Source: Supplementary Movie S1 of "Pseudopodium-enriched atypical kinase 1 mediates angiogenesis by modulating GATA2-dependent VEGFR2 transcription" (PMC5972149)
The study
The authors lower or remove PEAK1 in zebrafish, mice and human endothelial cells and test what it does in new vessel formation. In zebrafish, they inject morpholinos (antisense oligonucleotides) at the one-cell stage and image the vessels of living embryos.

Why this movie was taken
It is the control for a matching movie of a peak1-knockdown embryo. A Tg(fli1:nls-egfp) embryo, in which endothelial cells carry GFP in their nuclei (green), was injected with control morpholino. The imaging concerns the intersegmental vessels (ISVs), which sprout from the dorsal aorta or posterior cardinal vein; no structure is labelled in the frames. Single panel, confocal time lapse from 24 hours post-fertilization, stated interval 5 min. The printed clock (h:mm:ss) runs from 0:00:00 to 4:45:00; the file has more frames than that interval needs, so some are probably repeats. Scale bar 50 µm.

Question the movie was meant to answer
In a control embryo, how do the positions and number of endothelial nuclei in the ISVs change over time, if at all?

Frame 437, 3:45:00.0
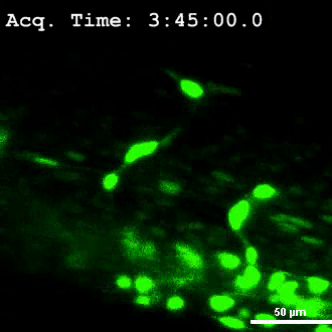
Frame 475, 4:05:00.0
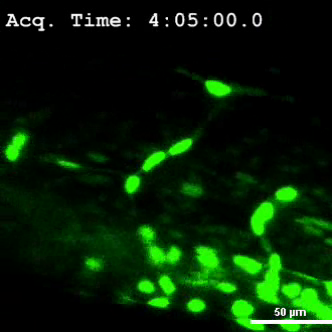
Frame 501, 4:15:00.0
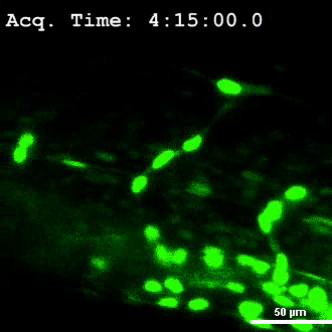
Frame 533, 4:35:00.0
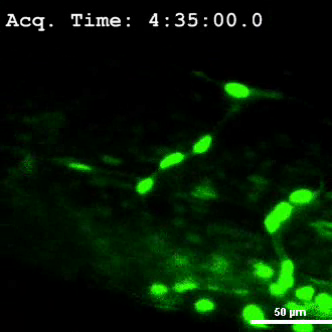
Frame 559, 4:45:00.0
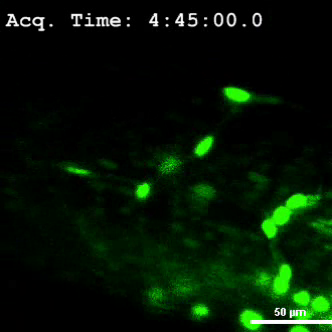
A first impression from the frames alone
One follower's nuclear GFP becomes a speckled haze while the nuclei on either side stay sharp. Seen: a compact nucleus at 4:35 is a dim, wider speckled patch at 4:45, while the nuclei directly above and below it in the same chain remain bright and sharp. Inference: possible nuclear envelope breakdown in a trailing cell, which would add cells from within the chain while it is stretching. Other options are local focus loss, nuclear rupture or cell death. The elongated core, smaller lowest nucleus and hazy axial nuclei keep focus plausible.

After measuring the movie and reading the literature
One vessel nucleus fades: division or lost focus
In the last ten minutes of the movie one of four nuclei in a growing vessel fades to a speckled patch; it may be a cell starting to divide, as such cells are known to do, or a nucleus slipping out of focus, and the movie ends too soon to tell.

What cannot be tested comes first: there are no z-slices, the movie stops at 4:45, and the nucleus is clipped beforehand. Nobody can see from this file whether two daughters appeared or whether the nucleus sat intact in another plane.

Seen: one of four nuclei in the middle sprout fades, in one embryo. The middle follower is bright and elongated at 4:35, shorter and dimmer at 4:40, and a speckled patch at 4:45. Its signal falls to about 38% of a clipped value, while the nuclei below, above and at the tip keep 0.99-1.01 of peak. The claim that it becomes wider fails: signal beside it hardly changes and only the bright core is lost.

Is it alone in the frame? No. Ten of 24 other peaks, or 3 of 14 that were bright, fade to 0.75 or less over the same ten minutes, mainly in the axial vessels. One axial nucleus collapses at the same two steps with a similar profile. That pattern suggests shifting focus. Earlier, the lower nucleus of this sprout hazed at 0:15 and returned as one nucleus, so haze does not by itself mean division.

But focus does not explain it neatly. The matching axial nucleus is about 82 µm away, whereas neighbours 20 and 26 µm away do not dim. A plane fitted to the fading elsewhere predicts 0.85-0.88 for this position and 0.60 was observed, a residual of only 1.3-2.0 SD. The haze is noisier than all three other bright faders and rounder than before, as a cell rounding for mitosis would be.

Against mitosis, no GFP appears beside the nucleus, the links to both neighbours dim, and neither movie offered a confirmed envelope breakdown for comparison. I put mitotic entry at 44%, focus loss at 41%, rupture or death at 12%, and display or compression at 3%. The cause is therefore undetermined.

The knockdown movie settled nothing: automatic hits were common in both movies, and no clear chain equivalent was seen by eye. The paper uses these movies for migration and cell counts and does not report this event in the passages and figures read. If it is mitosis, it is known: unlumenised stalk cells in this vessel round and divide, and nuclear contents become cytoplasmic as ISV cells divide. If it is focus, it is an artefact. Neither outcome is new. One later frame or a neighbouring slice would decide.

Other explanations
1. Local focus loss, about 41%. For: regional fading in the same interval (3 of 14 bright, 10 of 24 all); an axial nucleus falls at the same two steps with a similar radial profile (252,247,206,145,90,61 -> 140,123,100,81,61,45; haze 254,251,222,146,96,74 -> 172,137,121,88,69,47); no off-axis gain; dimmed links; the 0:15 precedent. Against: the similar axial nucleus lies about 82 µm away (positions); both chain neighbours stay sharp, so the middle nucleus would have to lie off their plane; plane-fit residual; higher speckle than the 3 controls. The 0:15 precedent differs: it stayed elongated and was the end of the chain.
2. Nuclear rupture or cell death, about 12%. For: loss of compact nuclear GFP. Against: no fragments, no GFP gain beside it; no death or membrane marker.
3. Bleaching, display or compression, about 3%. Against: neighbours steady; frames 543 and 560 agree. Compression may add speckle.

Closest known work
Nearest: PMC4610218 (opened, passages). Stalk cells dividing before lumen formation in zebrafish segmental arteries (n=10) round up and divide. Same vessel and follower position; differs in using junction, cytoplasm and histone markers and showing completed divisions.
PMC8175085 (opened, passages). In 24-25 hpf ISV tip cells, H2B-mCherry appears in the cytoplasm just before division, attributed to nuclear membrane disruption. Differs: tip cell, histone reporter, z-stacks every 15.5 s.
Not opened: PMC2755469 (search opening only), Ran-GFP nuclear in interphase and dispersed in mitosis, human cells.
Left as new: nothing established.

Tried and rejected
My first draft leaned on focus loss (50%) from the simultaneous fading and one matched axial nucleus. The check weakened that: the fade-plane fit leaves the haze below prediction, and speckle is higher than in 3 of 3 bright faders; a faint left-sprout nucleus did reach 0.215, so speckle alone does not decide. Spread test came out against release of GFP; link test too, though rounding could dim links. Automatic scan for isolated fades is too unspecific: 40 hits in S1, 66 in S2, mostly axial; one other S1 sprout hit (237,174; 2:10 to 2:25) coincides with loss of the right sprout from view. Calibration failed: count increases (upper pair 0:20-0:30, right sprout 4:35-4:45, S2 left pair) showed elongation or overlap, no clear haze.

